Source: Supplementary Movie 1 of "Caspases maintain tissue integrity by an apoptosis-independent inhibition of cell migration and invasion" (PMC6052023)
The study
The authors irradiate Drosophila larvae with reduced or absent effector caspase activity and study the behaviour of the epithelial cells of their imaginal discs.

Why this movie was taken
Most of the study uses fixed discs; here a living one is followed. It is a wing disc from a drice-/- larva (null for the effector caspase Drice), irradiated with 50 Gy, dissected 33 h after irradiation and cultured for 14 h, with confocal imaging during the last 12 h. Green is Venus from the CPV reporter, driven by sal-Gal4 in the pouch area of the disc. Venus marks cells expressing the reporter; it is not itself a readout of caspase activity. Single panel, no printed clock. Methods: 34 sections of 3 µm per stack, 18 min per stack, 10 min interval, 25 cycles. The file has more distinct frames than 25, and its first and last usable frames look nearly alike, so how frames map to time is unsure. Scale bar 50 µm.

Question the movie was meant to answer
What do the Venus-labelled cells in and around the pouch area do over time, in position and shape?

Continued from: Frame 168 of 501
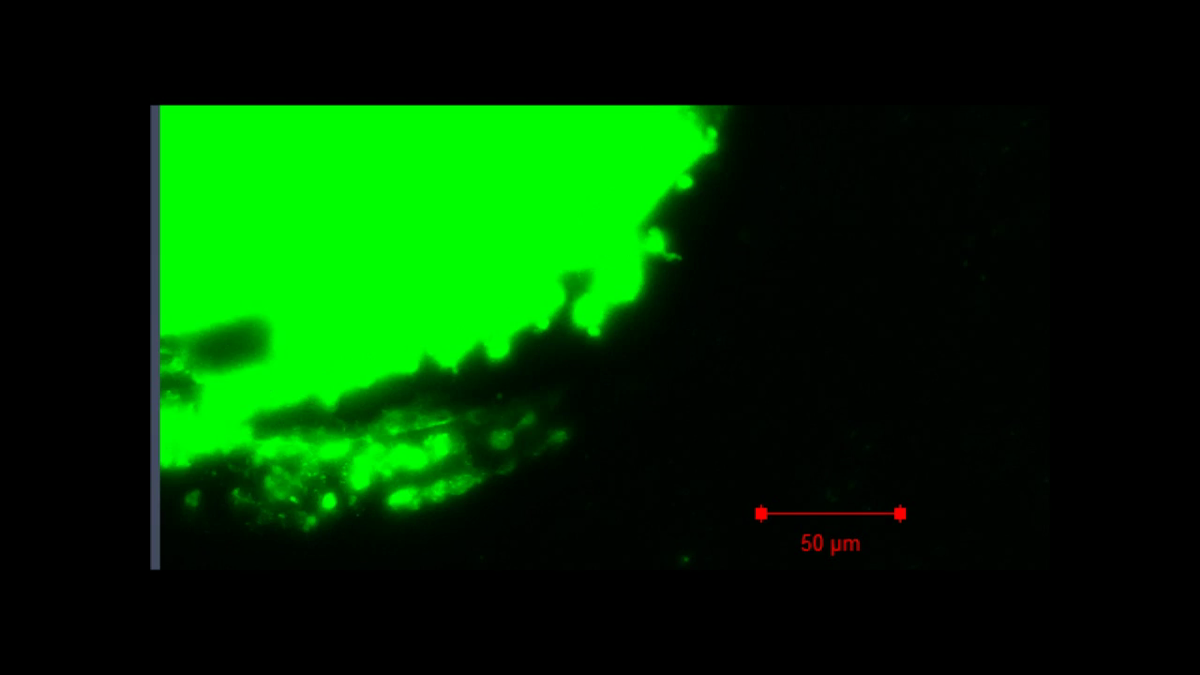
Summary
The pouch is a columnar epithelium held together by junctions, matrix contact and tissue tension. Irradiation normally activates p53, Dronc and then effector caspases, so damaged cells fragment and leave. In this drice-null disc that last step is weakened, and labelled cells detach from the pouch margin, many as whole rounded bodies. Frames 1–167 are one pass of 25 time points about 28 min apart (about 4 min per frame). A lobe beside the notch stretches and releases bodies by about 1 h. They clump by about 2 h and form a free cluster by about 3 h. A second site sheds two small bodies by about 5 h. From 7 to 11.5 h the lobe breaks into separate cells, one of which blebs into pieces that partly regather, while other buds along the margin round up or come apart. Meanwhile the labelled edge recedes by about 11–16 µm, and most patchy bodies shift 7–10 µm the same way and dim without dispersing. Loss of adhesion followed by cortical contraction probably explains most of the detachment. In vitro, Drice but not Dcp-1 cleaves the β-catenin Armadillo (PMC2657781), so that cleavage is unlikely to be what frees these cells. Frame 168 repeats frame 1: the movie loops and the tissue does not recover.

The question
The movie answers this partly. Labelled cells at the pouch margin stretch, detach and round up, singly or in groups (frames 15–56, 103–162). The clearest outward displacement is the early group's (frames 1–35), which runs against a small shared shift of its neighbours, then nearly stops and only changes outline. Two bodies on the margin away from the notch, and a ball midway along it, stay almost in place while the pouch edge recedes (frames 35–149), so some separation is retreat of the tissue rather than travel. Part of that retreat is shared tissue movement, and fading Venus probably exaggerates it. Detachment from the pouch margin is therefore clear, but active migration is not: no sustained leading protrusion appears. Saturation hides cells inside the pouch, and with no non-irradiated or Drice-positive comparison, the movie cannot assign cause.

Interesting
1. The free cluster coheres for about 8 h after separating, while its outline repeatedly rounds and becomes angular. It may be a group of living cells retaining cadherin adhesion. I am moderately sure it persists as one mass, but not that it contains several living cells; its loss of apparent area matches fading in a neighbouring body, so it need not be shrinking. Membrane and nuclear markers with a viability dye would test this.

2. A shed body blebs into bright pieces, which then gather into a lumpy mass, while a neighbour stays smooth (frames 128–162). This could be incomplete apoptosis with residual Dcp-1 activity, reversible blebbing, or passive clumping. Confidence is low at 28 min sampling. Faster imaging with a membrane marker and an active-caspase sensor, with and without Dcp-1, would help.

3. A tight group of faint puncta enters from outside the disc (frames 68–74), slows to about 20 µm per step beside the patchy bodies, then moves off at about 65 µm per step and leaves view (by frame 115), covering about 300 µm in just under 3 h. Staying together along a curved path fits debris inside a haemocyte better than loose drifting fragments, but flow carrying one piece of debris is possible and the carrier is invisible. Labelling haemocytes, for example with Hml-driven RFP, would test it.

